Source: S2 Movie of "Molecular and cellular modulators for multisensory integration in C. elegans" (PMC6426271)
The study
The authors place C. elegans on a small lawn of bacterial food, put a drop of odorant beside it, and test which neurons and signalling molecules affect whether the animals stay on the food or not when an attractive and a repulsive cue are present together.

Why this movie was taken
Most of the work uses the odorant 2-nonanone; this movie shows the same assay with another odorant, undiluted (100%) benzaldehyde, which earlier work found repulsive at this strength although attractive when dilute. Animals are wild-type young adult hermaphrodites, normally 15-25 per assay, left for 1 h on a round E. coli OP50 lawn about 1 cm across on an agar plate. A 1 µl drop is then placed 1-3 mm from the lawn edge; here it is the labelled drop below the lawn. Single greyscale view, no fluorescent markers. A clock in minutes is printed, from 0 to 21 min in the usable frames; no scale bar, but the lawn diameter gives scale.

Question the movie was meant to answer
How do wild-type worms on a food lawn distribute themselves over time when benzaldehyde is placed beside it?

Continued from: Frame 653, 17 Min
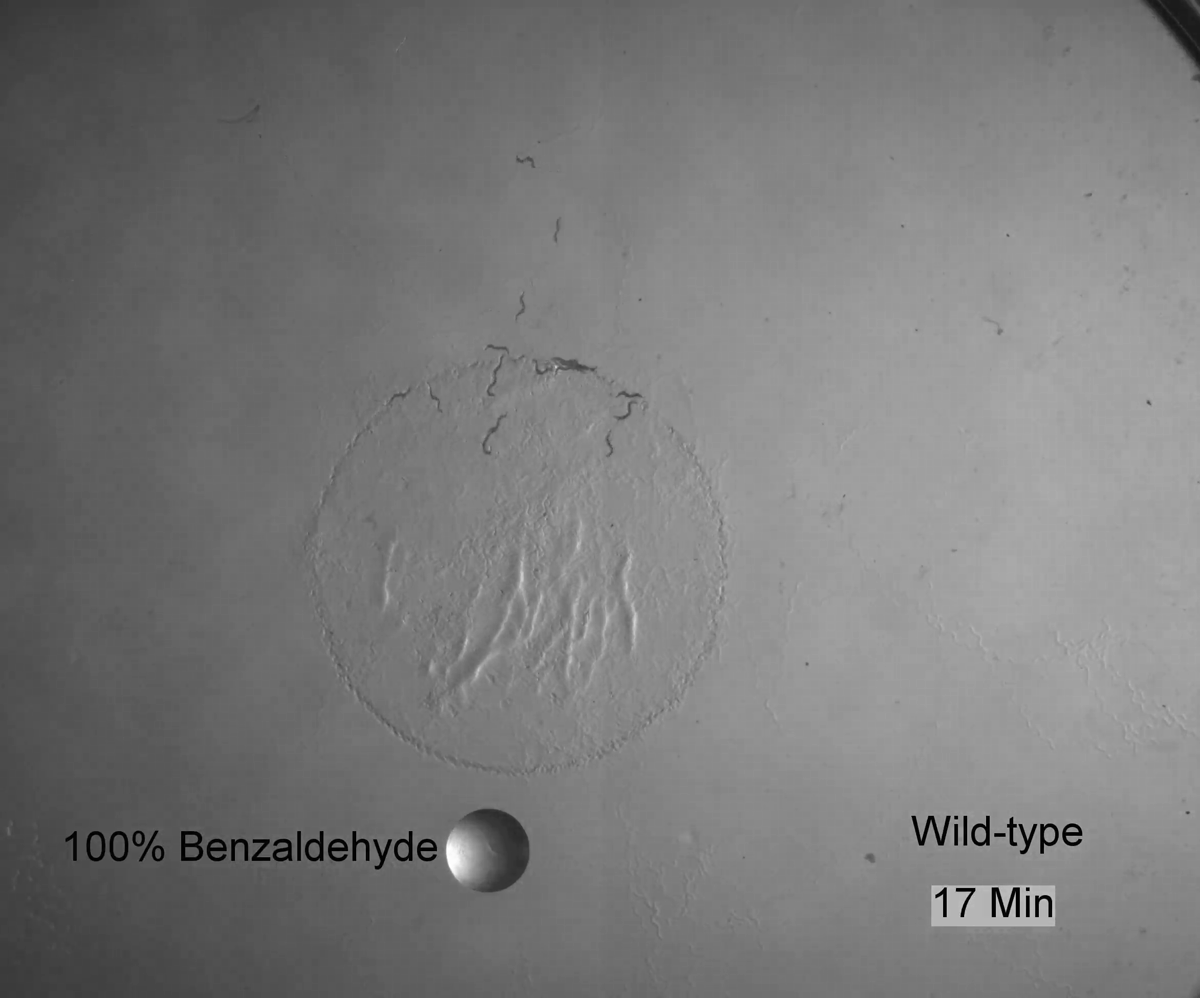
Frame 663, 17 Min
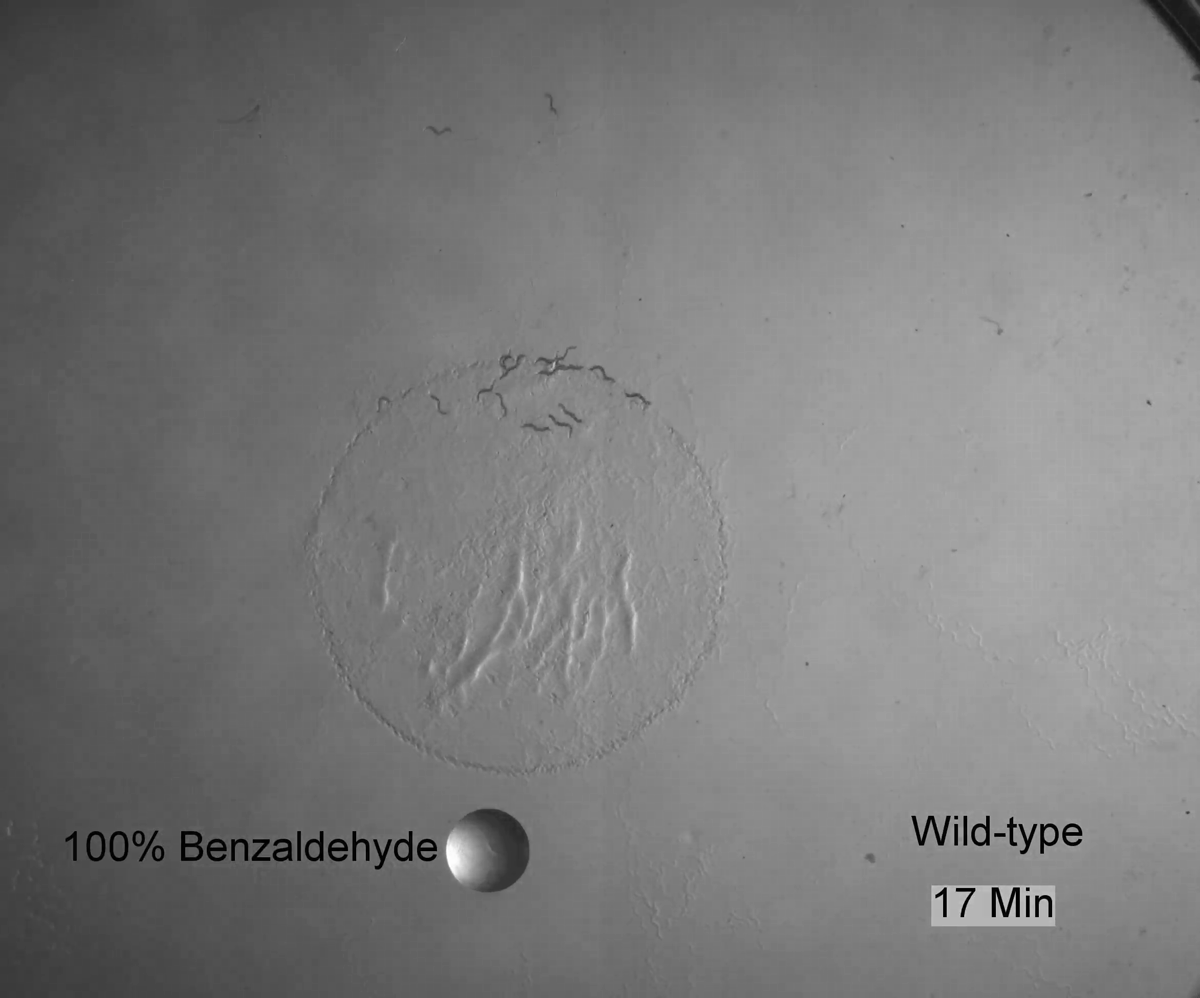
The same border crossing now has both outcomes: two worms keep running while food recaptures the third. The animal nearest the rim, about 1.3 mm out, curled into a tight, hook-like bend, reoriented and rejoined the far-rim knot. This resembles an omega turn, the deep bend *C. elegans* uses to reverse heading, and was probably triggered by loss of bacterial cues. The 17 min count of three on bare agar therefore included one excursion. With the runner that had already passed out of view, however, three sustained departures began within about 80 s, so the shift toward leaving stands.

The other two crossed more agar without visible reversal. The former edge-follower ran about 3 mm almost straight away from the benzaldehyde, ending over 6 mm beyond the rim; the other covered about 2 mm, mostly sideways. Their diverging paths argue against simple track-following and fit prolonged runs with loose steering.

On the lawn, worms from one flank moved across the far strip, and three now lie side by side about 1.5 mm inside the rim. None enters the near half, so avoidance persists while food holds about a dozen animals.

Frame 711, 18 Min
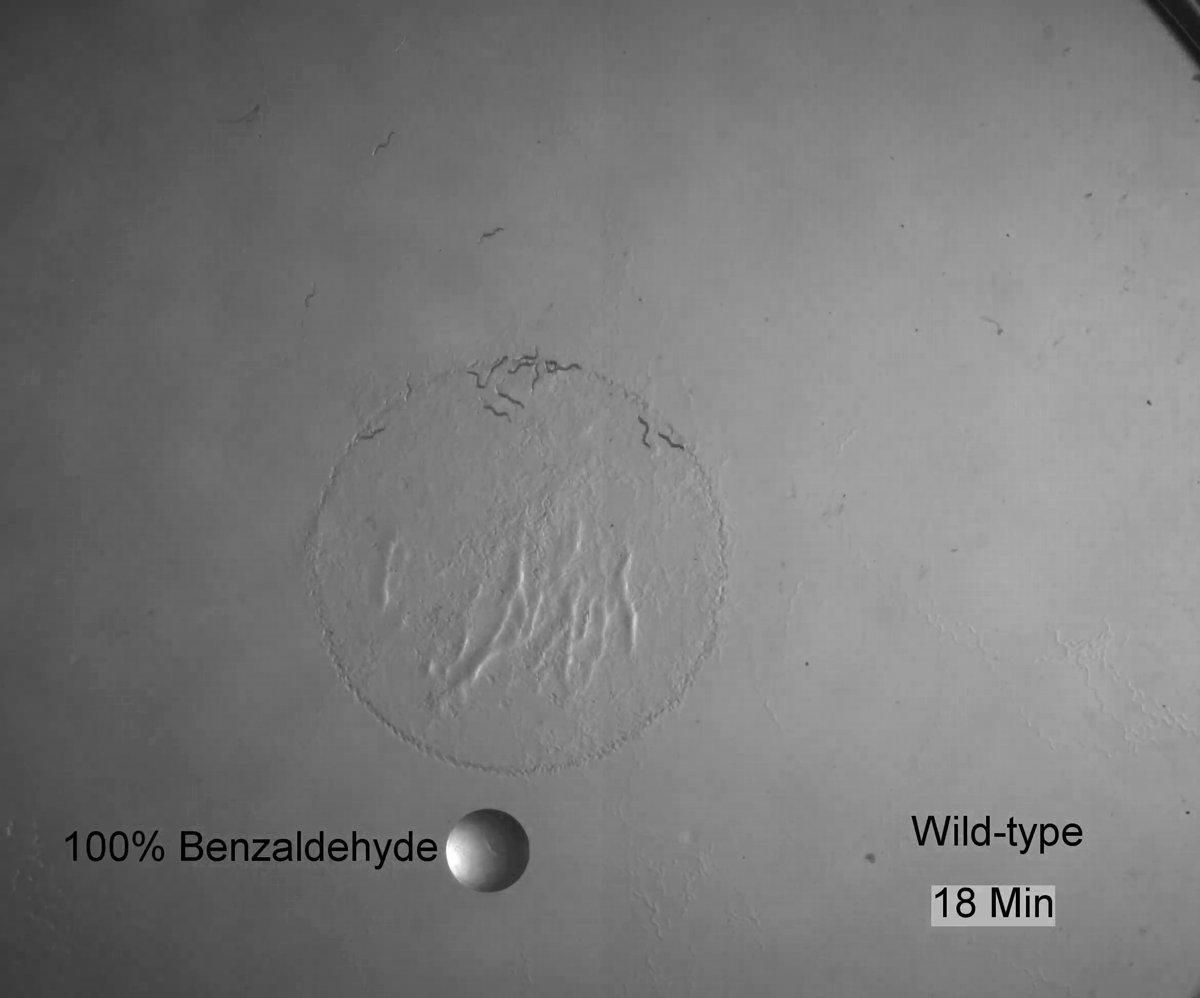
The balance is now clearly tipping toward departure: three new worms have left the food in about a minute, while the two earlier runners have apparently passed out of view. The shift suspected at 17 min is therefore real, even though one of the three counted then was only making an excursion. Two of the new leavers crossed one side of the far rim in succession and a third crossed the opposite flank; they are now roughly 3 to nearly 6 mm out. These separate exits argue against simple following, and favour more edge crossings becoming sustained runs, probably as repellent input increasingly overrides turn-back.

Steering stays loose. The first new leaver probably veered partly back toward the lawn before reorienting outward, and one earlier runner coiled tightly far from food, consistent with an omega turn.

Food still recaptures some animals: a companion of the flank leaver and another worm just outside the rim apparently returned. About ten or eleven remain on or at the far rim, the deepest about 1.3 mm inside, so the near half stays avoided.

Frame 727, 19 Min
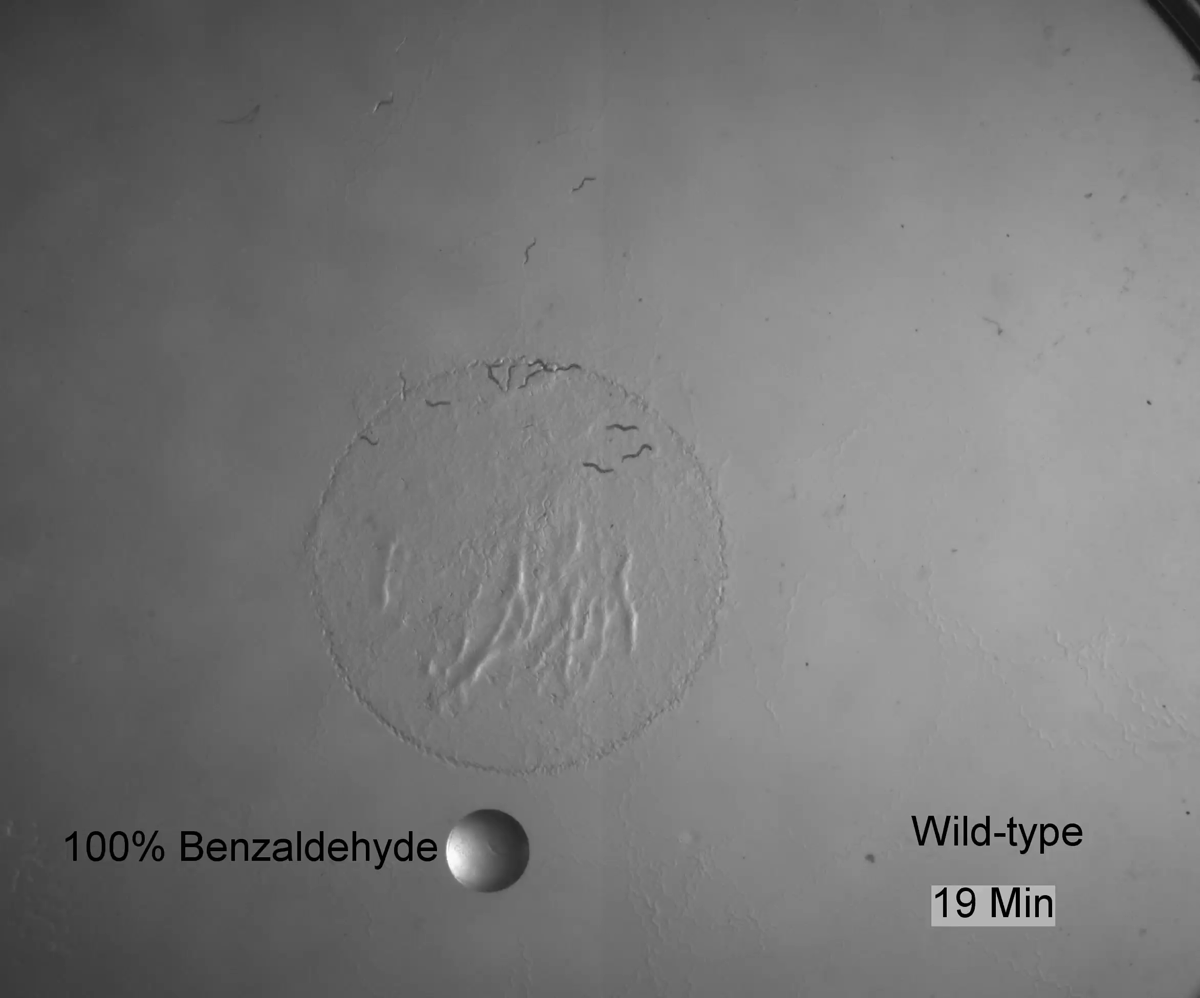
Departures continue, but the food still holds about ten worms. A fourth recent leaver set off from the far-rim knot and ran almost straight away from the benzaldehyde, reaching about 2.6 mm beyond the rim. The flank leaver covered about 5 mm outward with no visible reversal. Another first slipped back slightly, then ran obliquely outward for about 3 mm. The most distant runner has probably left view. These paths again suggest that suppressed turning sustains escape without precise steering.

A worm that wandered up to 0.8 mm outside one flank returned to straddle the rim. On the opposite flank, a worm near the edge curled tightly, consistent with an omega turn, and was soon inside the lawn with its neighbour, as expected if loss of food triggers turning back.

One inner worm crossed the strip to join them, about 2 mm inside the nearest rim. The inner limit has therefore loosened locally, possibly through individual sampling or weakening avoidance, but the near half stays empty.

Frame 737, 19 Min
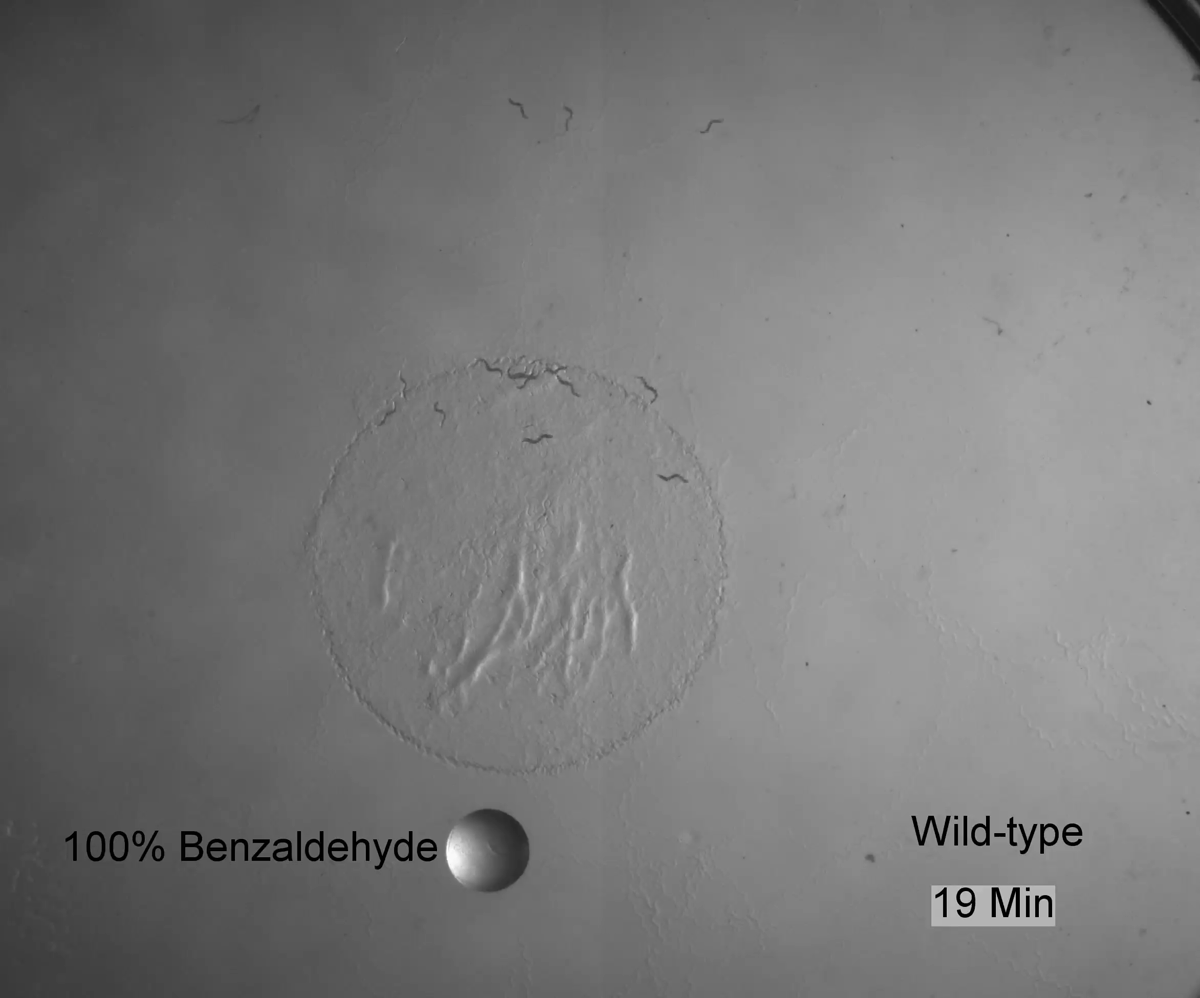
The exodus pauses: no worm newly commits to leaving, and food holds about ten animals while three earlier leavers keep cruising. One runs about 3.4 mm almost straight away from the benzaldehyde, to nearly 6 mm beyond the rim. Another covers a similar distance obliquely outward. The third, probably the flank leaver, swings sideways and then arcs slightly back toward the lawn. Its curve suggests that far from food, outward bias is weak, either because odour changes little there or because ordinary local search resumes.

On the lawn, the three flank worms that lay together separate in different directions: one crosses toward the middle of the far strip, another heads for the side rim, and the third reaches the far-side border and now straddles it. Their divergence favours individual sampling over a shared retreat or social grouping. At the knot, one animal pokes slightly outside and draws back, again consistent with turn-back at the food edge. The near half stays empty, so avoidance shows no clear weakening.

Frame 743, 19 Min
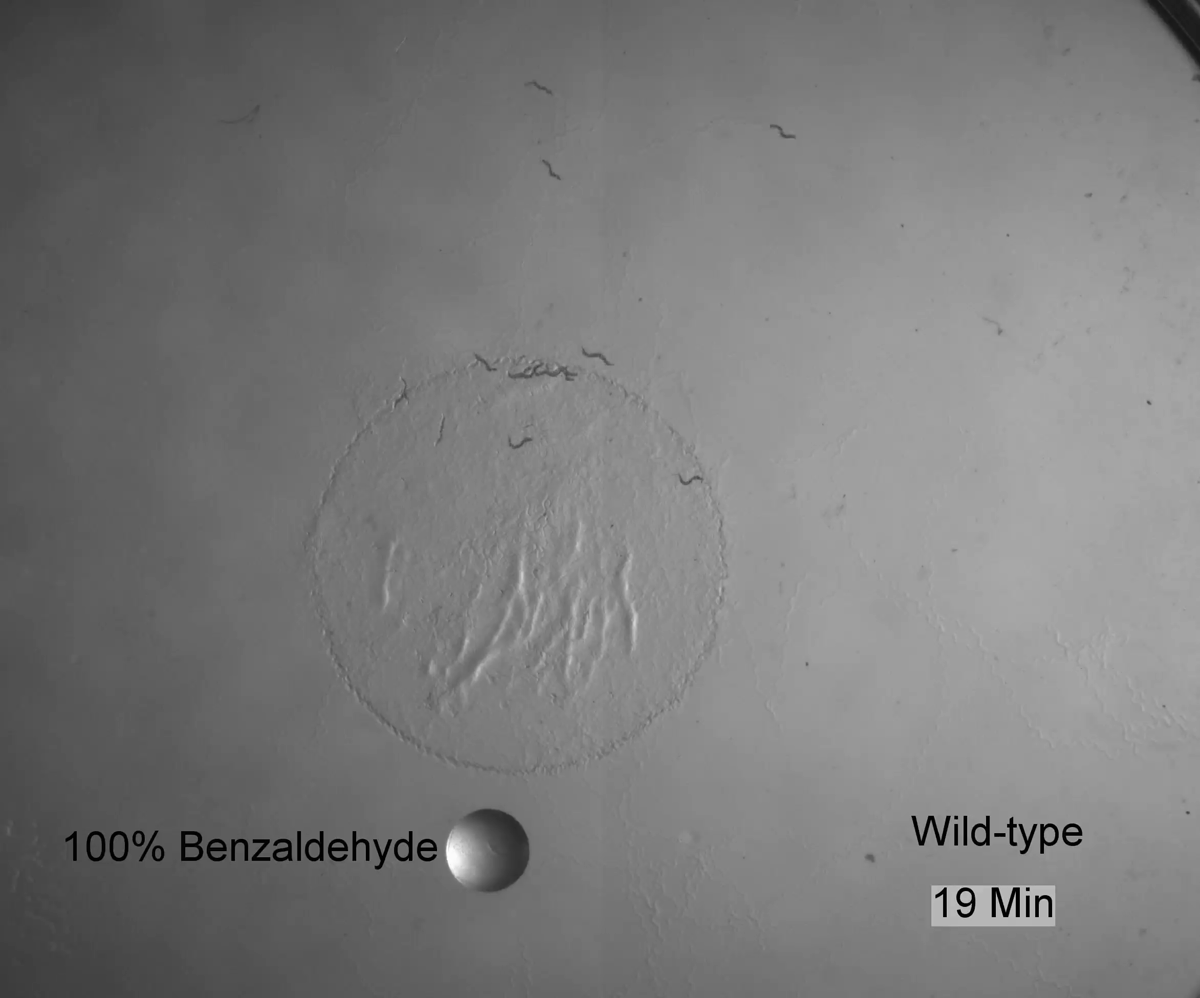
Food loss still turns worms back at the border, and the outward bias of animals already far from the lawn looks weak. The worm heading for the side rim reached it and partly crossed, then shifted back about half a millimetre, consistent with a brief reversal as bacterial cues fell. The animal straddling the far flank slipped onto bare agar and travelled about 1.5 mm along the border toward the knot, staying only about 0.4 mm out. Like earlier edge-followers, it has not committed to leaving.

Among the leavers, one heads back toward the food, closing from about 6 to under 5 mm beyond the rim; another gains slightly more distance and the third runs mostly sideways. This probably reflects local search or a shallow odour gradient there, and need not be food-directed return.

The knot draws together side by side, while the inner worm makes a shallow shift and bends about 2 mm inside the rim. None enters the near half, so avoidance holds.

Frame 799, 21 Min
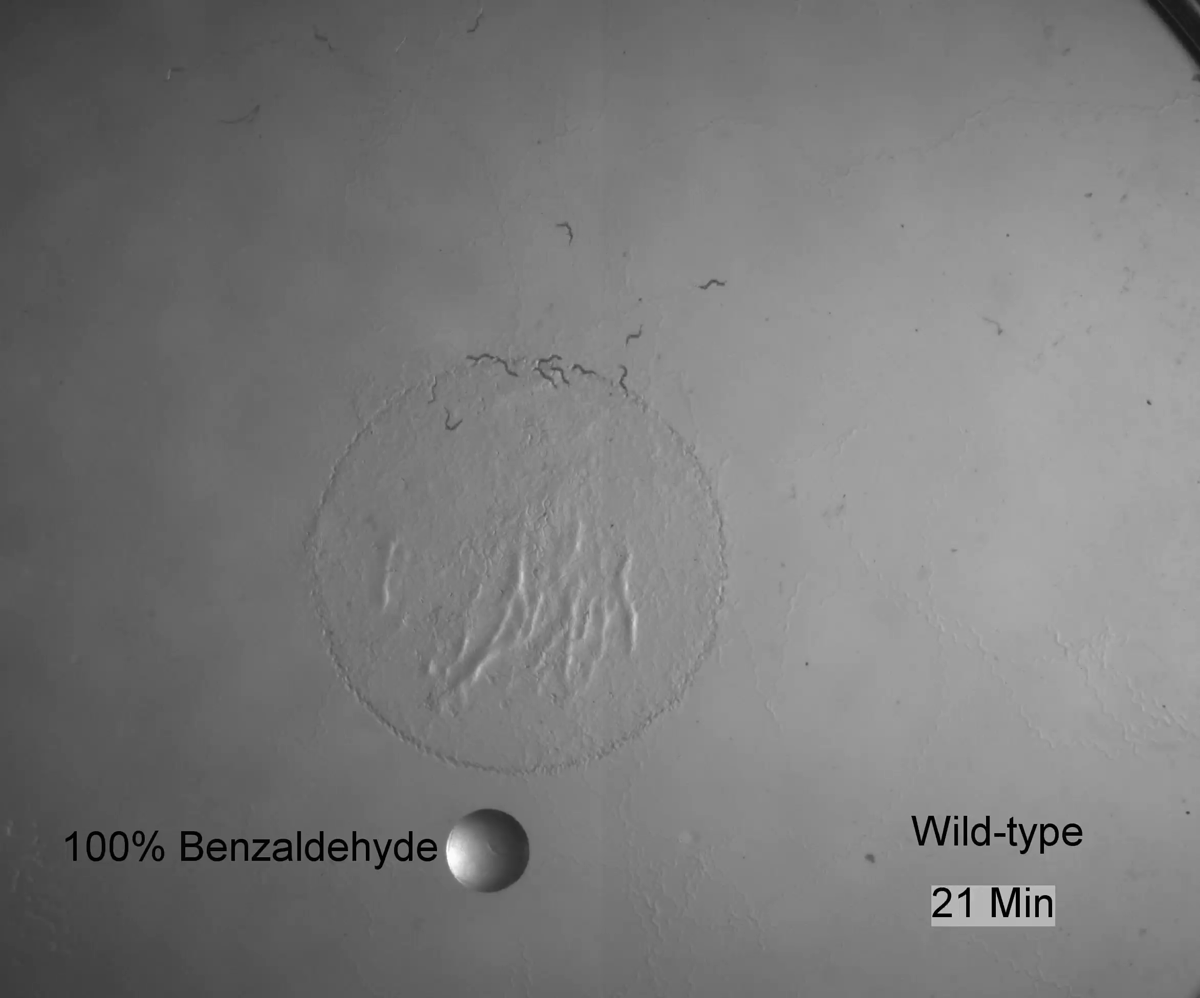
Repulsion is drawing worms off again, but food still holds about nine, so after 21 min the conflict ends in a split outcome. The edge-follower apparently rejoined the knot, consistent with turning back as food signals fell. A worm poking out of that knot then ran outward, nearly straight from the benzaldehyde for about 3 mm before veering sideways, and is over 8 mm from the lawn. A second followed the border for some 15 s, then ran obliquely to about 3 mm out. The nearest worm on bare agar is about 1.3 mm out, not yet clearly committed.

Of five animals now off food, two are over 8 mm beyond the rim; one of these has just come back into view heading toward the lawn. An earlier leaver cruised sideways out of view at about 0.2 mm/s. Two others looped back, one to about 2.7 mm from the lawn and one to about 4 mm; the first wandered there, while the second turned tightly and ran off out of view. None re-entered the lawn, fitting local search or renewed avoidance rather than completed food-directed return.

The worm testing the side rim came back inside, lingered about 2 mm deep, then probably joined the border group. The deepest animal is now only about 1 mm inside, so the earlier inward loosening was temporary and avoidance persists.

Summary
Feeding worms weigh bacterial cues that hold them on food against benzaldehyde vapour that repels them. Repulsion first changed where they fed. At 0 min nearly all of about 20 adults were scattered over the lawn; by 2 min those nearest the drop had turned inward, and by 5 min the near half was almost empty. By 11 min the remaining worms were packed into the far quarter, and one had left, straight from the crowded far rim. A second left at 12–13 min. From 14 to 15 min several worms crossed the border but returned, probably because losing bacterial contact triggers turning back. Departures then became more frequent: about six sustained exits began between late minute 15 and 18.5 min, and at least three more by 21 min, when about nine stayed on the food. Probably repellent input, with ASH the best-supported sensor, increasingly overrode turn-back, letting crossings become sustained runs, while bacterial signals held the rest. Single worms sometimes moved inward, but none re-established itself in the near half.

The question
Wild-type worms redistribute in two stages: they crowd onto the part of the lawn farthest from benzaldehyde, then leave singly or in small bursts, mostly outward from the far rim. The 0 and 12 min frames show the scattered start and the crowding; 14 min shows edge-testing; 17 and 21 min show worms on bare agar, with five visible at 21 min and others already out of view. The movie answers clearly for this one plate up to 21 min. It answers only partly in general: there is no odour-free or dilute-odour control, no replicate, and the final stay-or-leave fraction is unknown. In other work, undiluted benzaldehyde made most worms leave a lawn within 50 min, whereas mock-exposed worms stayed (PMC7874617); undisturbed worms on small lawns left about once per 95 min and usually returned within 1–2 min (PMC10752585). The companion 2-nonanone plate shows the same two stages sooner, with most worms near the far rim by about 1 min, though they began in the far half.

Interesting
1. Border crossings ended either in brief excursions or in sustained runs, but the two are not separate classes: two worms followed the border on bare agar and then ran, and another worm lingered just outside from the start without leaving early. This suggests a repeated, reversible decision beyond the rim. I am fairly confident of the pattern, but not the mechanism. Tracking individuals while imaging calcium in AIB, AIY or RIA, or silencing ASH or AWB after crossing, would test it.

2. Departures bunched at about 16–18.5 min after a long standoff. Vapour build-up, fading food retention, physiological stress from the odorant, chance or social cues could explain this. Confidence is low with one plate. Measuring vapour, replacing the drop mid-assay, testing single worms and comparing replicate departure times would separate these.

3. Leavers steered loosely: several ran obliquely, at about 0.15–0.2 mm/s, and three looped partly back, one to about 2.7 mm from the lawn, before heading out again or wandering. Escape may rely on suppressed turning more than on directed steering. Confidence is moderate, because tracks were incomplete at the edge of view. Comparing reversal rates and heading with and without odour, across known gradients, would test it.

